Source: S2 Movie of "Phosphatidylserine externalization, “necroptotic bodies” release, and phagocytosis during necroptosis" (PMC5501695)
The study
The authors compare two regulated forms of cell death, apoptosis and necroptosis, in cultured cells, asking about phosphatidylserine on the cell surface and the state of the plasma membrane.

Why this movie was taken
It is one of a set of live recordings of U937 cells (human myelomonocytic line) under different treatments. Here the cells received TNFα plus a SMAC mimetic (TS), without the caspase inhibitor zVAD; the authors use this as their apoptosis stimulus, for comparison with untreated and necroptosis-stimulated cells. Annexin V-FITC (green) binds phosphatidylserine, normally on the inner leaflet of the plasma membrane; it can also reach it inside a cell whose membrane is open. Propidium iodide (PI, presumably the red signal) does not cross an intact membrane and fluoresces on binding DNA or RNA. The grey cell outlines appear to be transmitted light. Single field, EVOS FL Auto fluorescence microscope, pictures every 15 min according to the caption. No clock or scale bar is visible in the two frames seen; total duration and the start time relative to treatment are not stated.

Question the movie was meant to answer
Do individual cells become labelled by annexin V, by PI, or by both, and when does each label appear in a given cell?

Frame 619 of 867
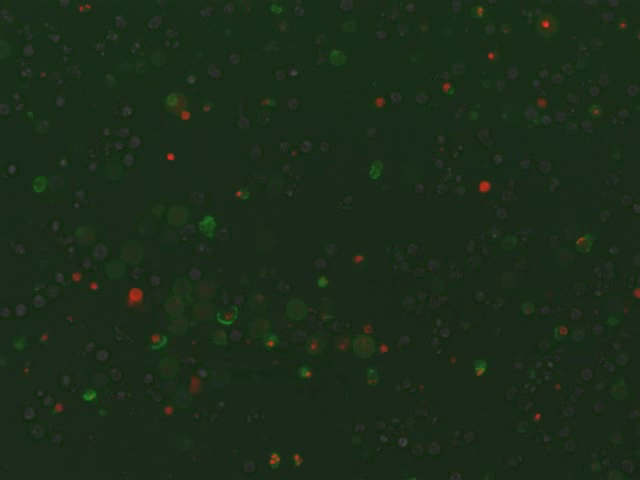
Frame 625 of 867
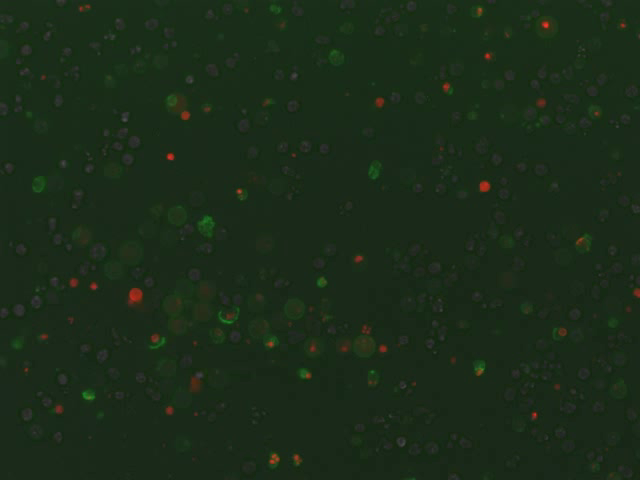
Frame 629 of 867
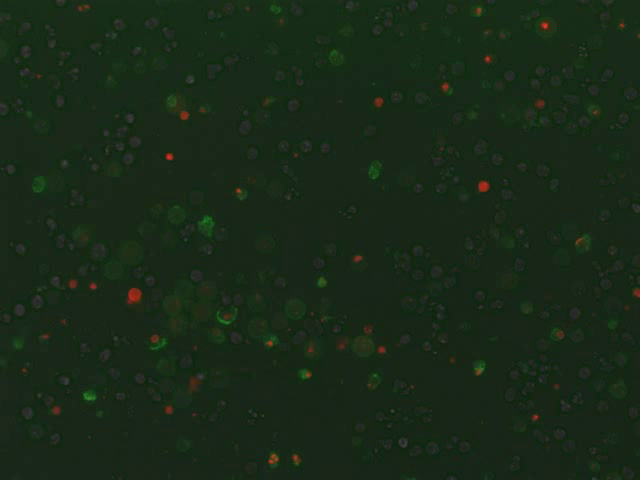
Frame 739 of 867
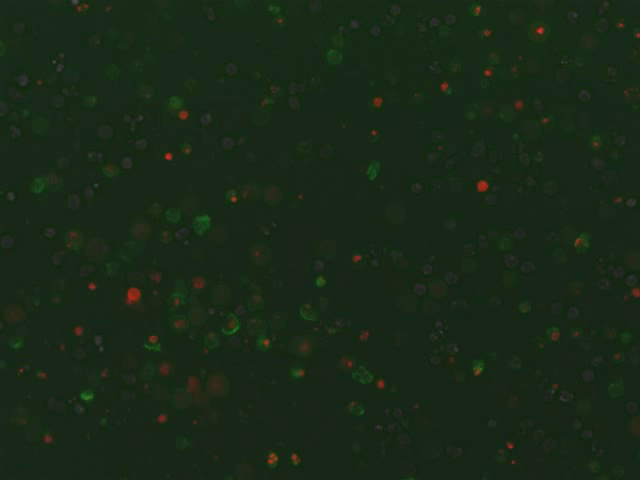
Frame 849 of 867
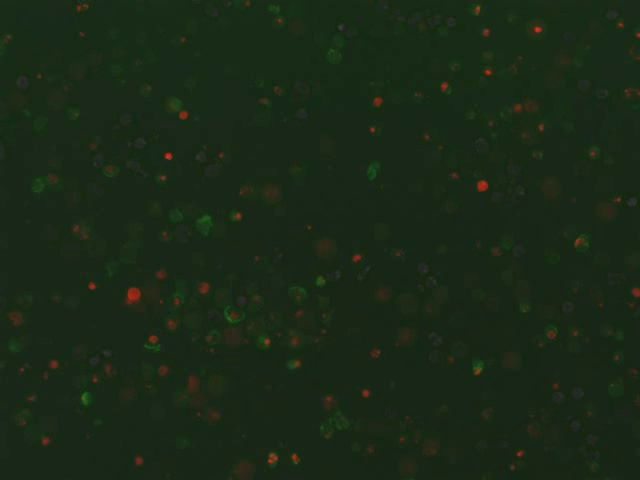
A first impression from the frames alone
A ruptured corpse becomes annexin V-positive and PI-negative, so it mimics an early apoptotic cell. Seen: the upper disc is double-positive, then loses its diffuse PI at collapse and stays a bright annexin V-only remnant to the end. A disc below the middle also loses diffuse PI when it crumples. Inference: nucleic acid escapes through the tear and leaves an empty membrane ghost. A snapshot or flow cytometry would score this as PS exposed on a sealed membrane, the opposite of its real state. The irregular annexin V-only patches at the start may be older ghosts of this kind. This bears directly on the movie's question about label order.

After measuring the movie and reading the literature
Burst dying cells can lose their death dye
Two swollen dying cells that carried both annexin V and a DNA/RNA dye collapsed and kept only the annexin V, so a later snapshot could take each for a cell with a sealed membrane.

The claim that survives is narrow: in this field 2 of 5 double-positive discs that collapsed became annexin V-only. The mechanism, loss of nucleic acid through a tear, is untested, because nothing here reports cytosol or DNA independently.

In the clearest cell, the disc near the largest PI corpse swells to about twice its neighbours' width and takes annexin V without PI (frames 425-475). Diffuse red then climbs to about 6600 units. One picture later the disc is a crumpled green scrap with red at background, and it stays so to the end. Noise for the same measurement is about 370. Two PI corpses change by 4% or less, another remnant by 7%, and focus does not shift. No comparable new red body appears within 60 pixels. The second cell is fainter: red falls from 1289 to background between two pictures, but it had risen equally abruptly, and a new red signal 59 pixels away was not identified, so it is weaker evidence.

The other three collapses kept a red spot or specks. A collapsing disc in untreated cells also kept its PI spot. None of three other U937 movies showed complete loss, though the detector missed the faint case here and could miss others. At the end, 6 of 27 annexin V-bright objects had little red; 2 of the 6 came from double-positive discs, and two others never showed clear PI. So ghosts are one source of annexin V-only objects, not the general one. The green patches at the start occur in every U937 condition and predate recording.

The paper partly contains the event. Fig 1F, TS, is this field rotated: at 3 h an arrow marks the first cell, and at 4.5 h its remnant is visible but unmarked while the arrow appears to sit on a neighbour. The paper's amine-dye-positive, PI-negative cells (Fig 2, S2 Fig) are read as a stage before PI. Post-rupture remnants might fall in the same gate, but that was not tested and single-cell gating may remove them. Fig 3 does not discriminate, and S1 Fig has no U937 images.

The pitfall itself is known: PMC2360094 warns that DNA-free annexin V-positive fragments may be scored as apoptotic. What is left as new is following the change over time in two cells. It is a caution about snapshots and does not overturn the paper's conclusion. A DNA prelabel with a retained cytosolic dye would settle the mechanism.

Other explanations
1. Focus or display change: about 0.03. PI corpses change by 4% or less and field sharpness is stable.
2. Compression erasing weak red: about 0.03 for case 1 (drop of about 6000 against a step noise of about 700), about 0.2 for case 2 (drop about 1400, with an equally abrupt rise).
3. PI-bearing nucleus ejected intact and lost from view: about 0.12. For case 1 the largest new red signal within 60 px is 4.2 against a disc level of 26.5, but fast or out-of-plane escape is not excluded. For case 2 a new red signal of 17.4 lies 59 px away, at the search edge; its identity was not established. The earlier 40 px sum is unreliable later (-5265 at frame 541), so it is not used.
4. Quenching, bleaching or digestion inside a closed shell: about 0.05; too abrupt, and corpses keep their red.
5. Object replaced by another: about 0.02; position continuous within a few px.

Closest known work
Nearest opened: PMC2360094 (lymphoma lines, 2007). It says annexin V-positive, PI-negative fragments that lack DNA or are sealed may be recorded as apoptotic cells, and that necrotic cells fall to sub-G1 DNA content. Same: the misclassification, and DNA loss after necrosis. Different: static photographs and flow cytometry; no cell followed from double-positive to annexin V-only. Left as new: that transition followed in time, in two U937 cells.
PMC5501695 (source, opened): A5+ dye+ PI- read as an early state; remnant visible in Fig 1F but unremarked.
Not opened, search openings only: PMC10113483 (review, phosphatidylserine on necrotic cells), PMC5007472 (live PI kinetics, bacteria).
Anuclear neutrophil 'ghosts' are recalled from memory; a check found no matching paper, so this is only a lead.

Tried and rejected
Corpse-centroid tracker in the wrong region, replaced by fixed apertures (23). Loss detector over four U937 movies (17): positive control passed (upper disc ranked first), but it missed case 2; the main hit at x597,y112, all three S3 hits and all three S1 hits rejected on strips (22, 39). 40 px ejection sum dropped as unstable. 'All annexin V-only objects are ghosts' rejected: of the 6 at the end, 2 came from double-positive discs, x39,y188 from a swollen disc without secure red, x372,y172 and x332,y52 had no clear earlier red (the second touched 858 once), and x14,y348 drifted in. Dim remnants near x128,y252 (transient red 1689) and x113,y268 not classifiable. Origin of the patches at frame 1 not decidable.

